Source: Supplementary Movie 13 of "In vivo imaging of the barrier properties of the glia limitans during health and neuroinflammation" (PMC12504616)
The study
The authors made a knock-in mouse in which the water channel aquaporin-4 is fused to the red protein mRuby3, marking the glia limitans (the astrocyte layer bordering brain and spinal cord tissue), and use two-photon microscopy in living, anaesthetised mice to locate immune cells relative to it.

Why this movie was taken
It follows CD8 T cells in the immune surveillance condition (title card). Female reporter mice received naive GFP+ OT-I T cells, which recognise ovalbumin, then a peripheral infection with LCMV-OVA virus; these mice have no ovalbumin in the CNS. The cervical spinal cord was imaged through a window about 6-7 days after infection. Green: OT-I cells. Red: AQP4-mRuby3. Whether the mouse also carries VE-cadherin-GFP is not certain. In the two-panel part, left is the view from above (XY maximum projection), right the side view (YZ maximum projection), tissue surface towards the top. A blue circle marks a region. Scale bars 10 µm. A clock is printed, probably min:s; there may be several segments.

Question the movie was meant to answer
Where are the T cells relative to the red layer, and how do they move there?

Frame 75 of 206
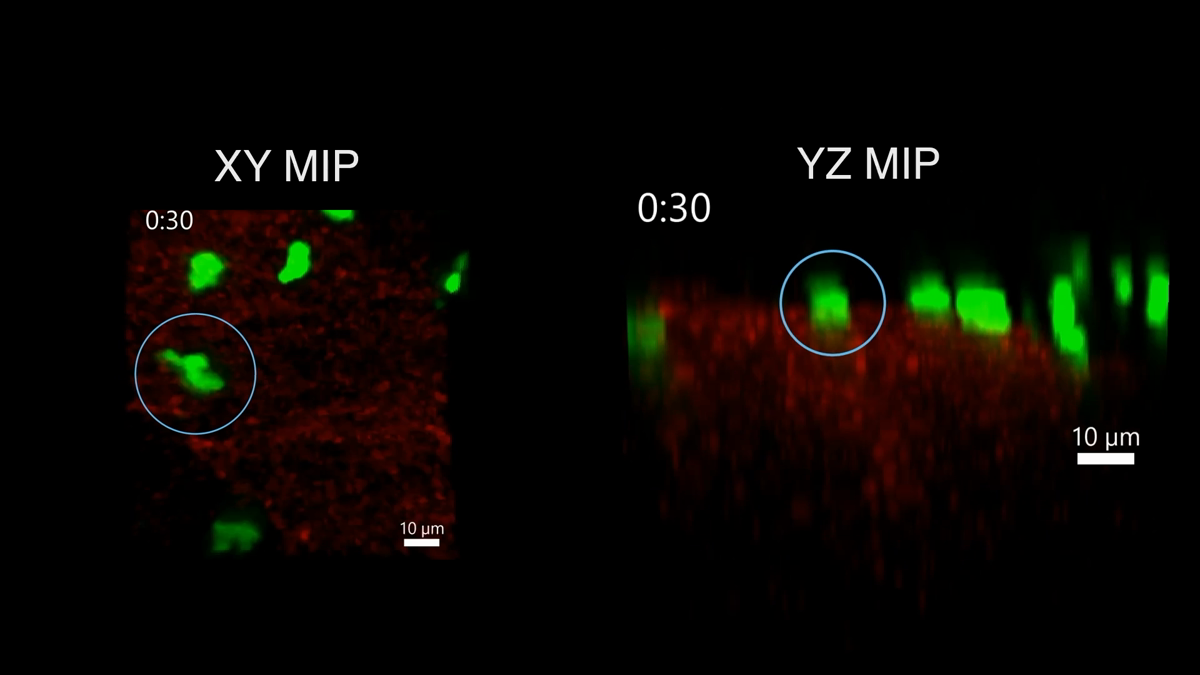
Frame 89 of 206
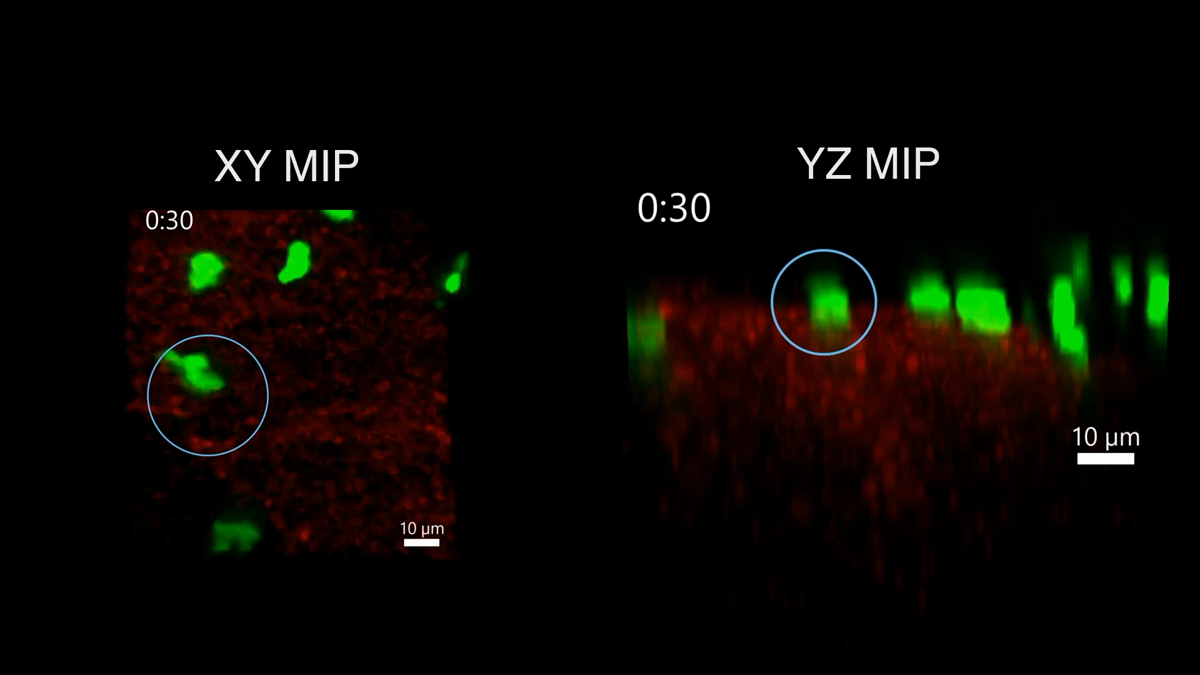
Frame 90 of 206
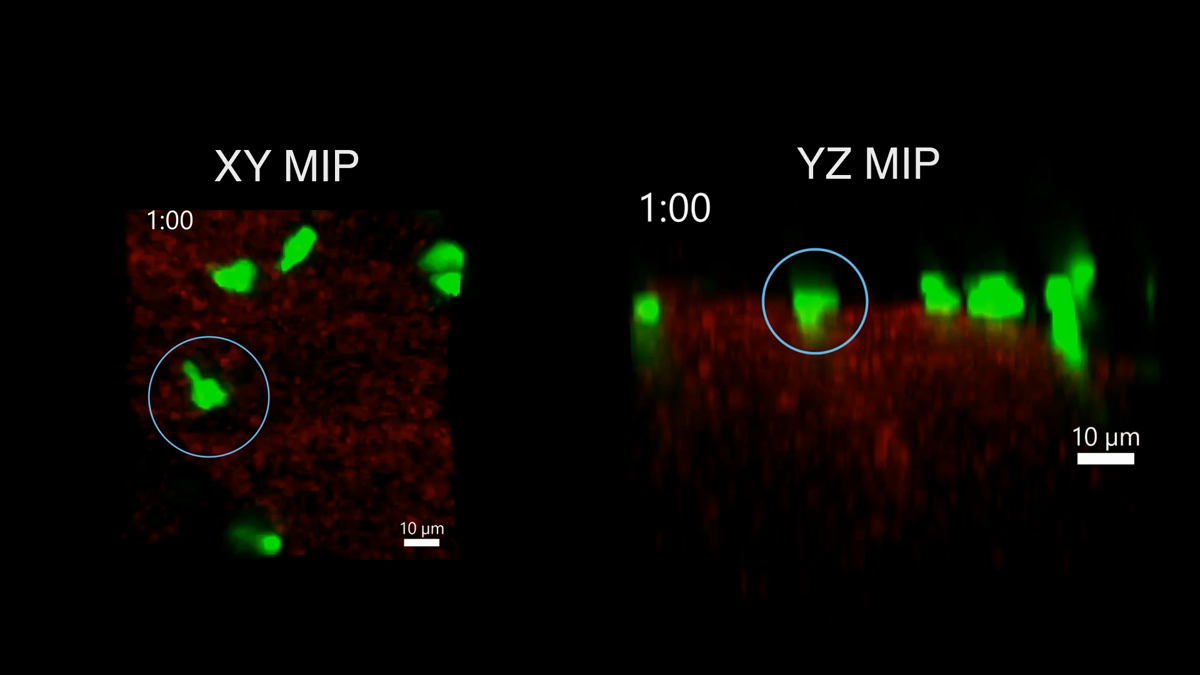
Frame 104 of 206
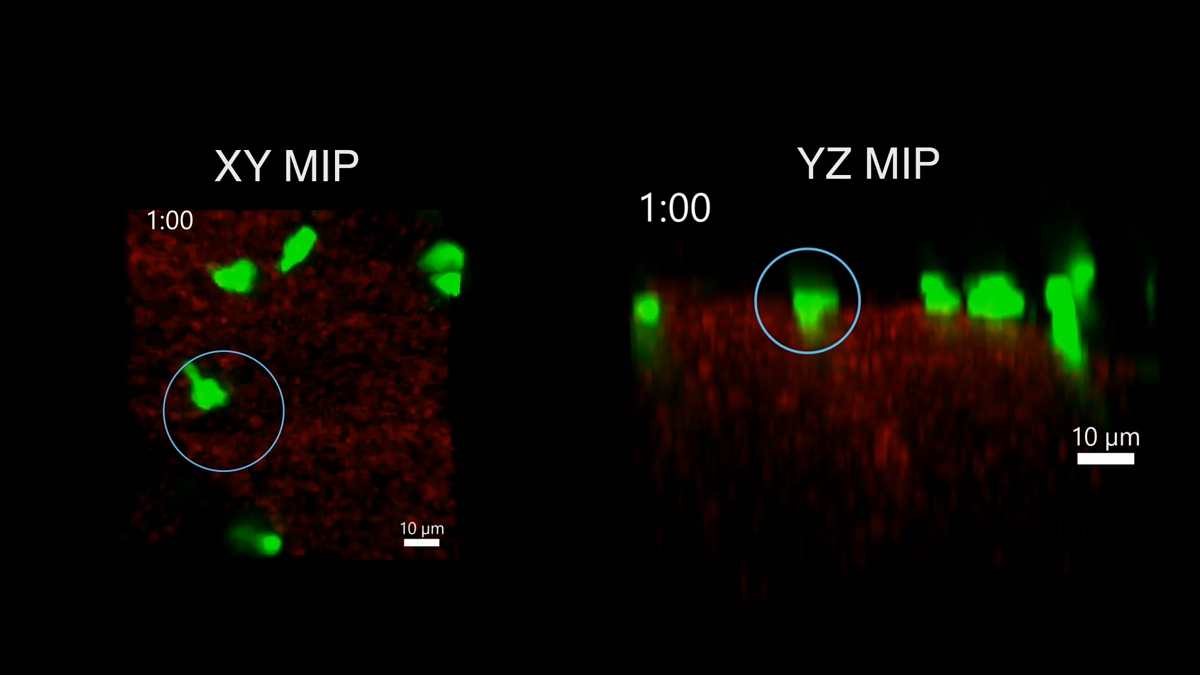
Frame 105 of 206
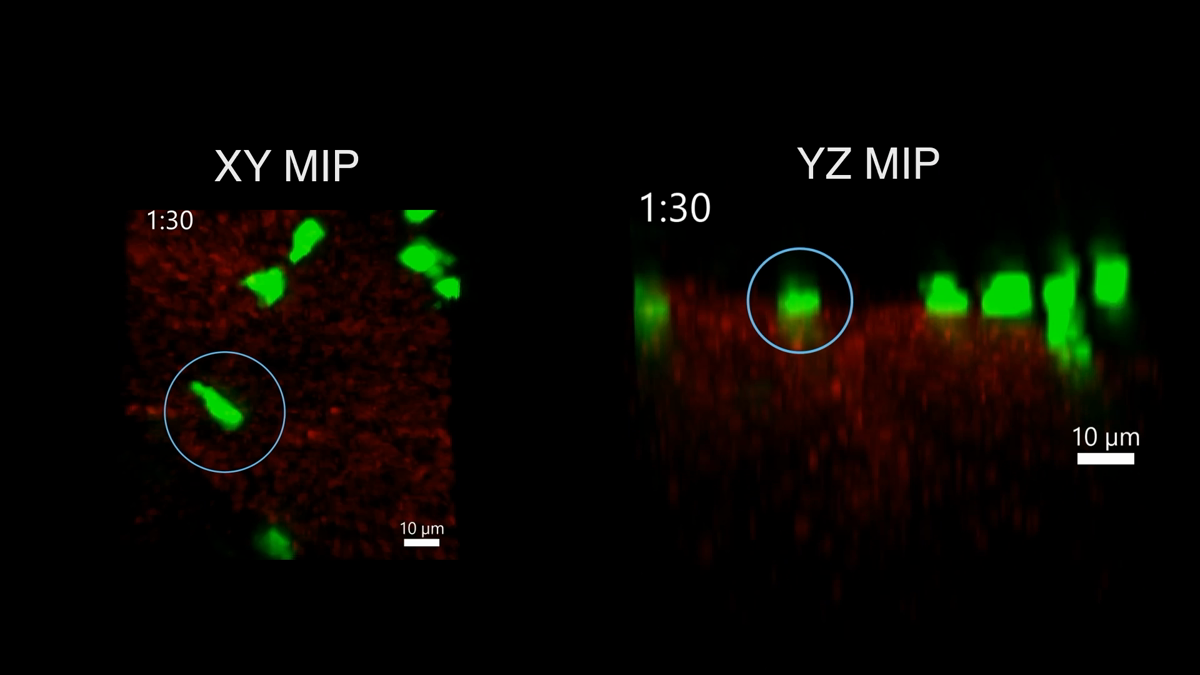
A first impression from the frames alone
One followed OT-I cell goes from sitting on the AQP4-mRuby3 edge to lying mostly inside the AQP4-positive band, and its GFP dims as it does so. Seen: at 0:00-1:30 this cell is a saturated, sharp body above the edge. From 2:00 to 4:30 it becomes lower and dimmer, with mottled overlap with AQP4-mRuby3, ending mostly at or below the edge. The cell beside it, which stays above the edge, and the deeper cell on the slope both stay brighter, so general dimming or depth in this view alone does not account for the change. Established: overlying tissue can scatter or absorb signal, and effector T cells without local CNS antigen are expected to stay mostly outside the glia limitans. Inference: this is the best candidate for entry into a subpial or perivascular space, or across the endfeet. Because the cell also crosses the field, surface slope or projection over a curved surface could produce part or all of it.

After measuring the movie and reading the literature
Cell probably follows a slope, not entering tissue
One T cell that seems to sink into the spinal cord's red boundary layer and dim is probably crawling over a sloping surface seen in a rotated side projection, although a shallow entry at the last time point cannot be ruled out.

The decisive test, a raw section under the cell, cannot be run on this movie. What follows concerns 1 cell at 10 time points.

The first reader saw this T cell sink from the AQP4-mRuby3 edge into the red band and dim. Both changes are in the pixels. Its height in the side view falls from row 297 to 333, about 6 µm, and its saturated fraction from .45 to .15, while the neighbour stays near .5. Lowering and dimming correlate (rho -0.89), which favours the first reader. Yet dimming starts at 2:00, before much descent; the lowest point is not the dimmest; and the end level matches that of the circled cell, which the authors place on top.

Entry into the glia limitans is not needed to explain the lowering. Matching the green profiles of the two panels shows that the side view is turned about 20 degrees from true YZ. The cell, travelling about 77 µm across the field, moves nearly along the line of sight. The red edge there is whatever stands highest along that line, not the surface under the cell.

The surface probably slopes along that line. Red peaks near rows 308 and 375 at the two ends of the view, where only one corner contributes, and forms a plateau between. A tilted-sheet model scanned over nine slopes fits best when the surface falls in the direction of travel, whether red is taken as uniform or weighted by the top view. The same fit recovered the right slope in 3 of 3 synthetic sheets. At slopes near the best (+20 to +36), the cell centre is above the surface at 10 of 10 time points. In the better, weighted model at +20 to +30 it starts 18 px above and ends 7 to 21 px above, about 1 to 4 µm. The fit is able to report the opposite: 1 other cell, at lower left, comes out below.

Some results go against me. My uniform model had suggested rising clearance, which the better model does not confirm. With a flatter surface the last time point falls 6 to 17 px below, at worse fit. Part-embedding at 4:30 therefore remains possible, and so does a subpial position, which the displayed channels cannot show.

The paper does not discuss this cell. Its text, Fig. 10 and the legend describe surveilling cells mostly crawling above the layer, and it reports crossing in neuroinflammation (Movie 15, viewed). The group's earlier paper warns that axial resolution limits such assignments. I judge the apparent entry most likely a projection artefact (about 75%), with 10% for entry into the AQP4 layer. The cause of the dimming is untested.

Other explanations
(a) Entry into or across the AQP4 layer, about 10%. For: lowering and dimming correlate; with slope +10 or less, 1 of 10 time points (weighted +10) or 1 of 10 (weighted flat, with 3:00-4:00 at 0-2 px) is below the surface. Against: those slopes fit worse.
(b) Entry into the subpial space without crossing AQP4, about 10%. Not testable: no pial or collagen signal is displayed, and the authors say SAS and subpial location could not be told apart.
(c) Wrong cell or mixing with neighbours in projection, about 5%. Predicted column agrees within 26 px early and 11 px late.
(d) Global bleaching or focus drift: against, as the neighbour stays at .47-.58 and the red edge at columns 820-880 at rows 300-310. Local thinning, reshaping or shading of the cell could cause dimming; untested.

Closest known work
PMC12504616 (opened, source): CD8 T cells mostly above, few below the layer in surveillance; crossing in neuroinflammation. Same movie; this cell not discussed. PMC10511632 (opened, keyword passages): nearest other paper; same group, OT-I cells, cervical cord; cells above and below the pia, with limited axial resolution leaving flattened cells unassignable. It uses VE-cadherin-GFP rather than AQP4. PMC8899531 (search abstract only): astrocyte JAM-A and T cell entry past the glia limitans in autoimmunity. Nothing biological is left as new; only the geometry warning for this movie is added.

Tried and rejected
Treating the side view as true YZ with the printed bars failed to match cells (a check gave no output and was rerun coarser). My earlier claim that clearance rises was dropped after weighting red by the XY panel. My earlier claim that brightness does not follow depth was narrowed: within this cell it correlates. Merged yellow was not used, since a maximum projection cannot show co-location. Movie 14's angle fit was axis-aligned but weak (r 0.43, with -6 and -12 degrees close).

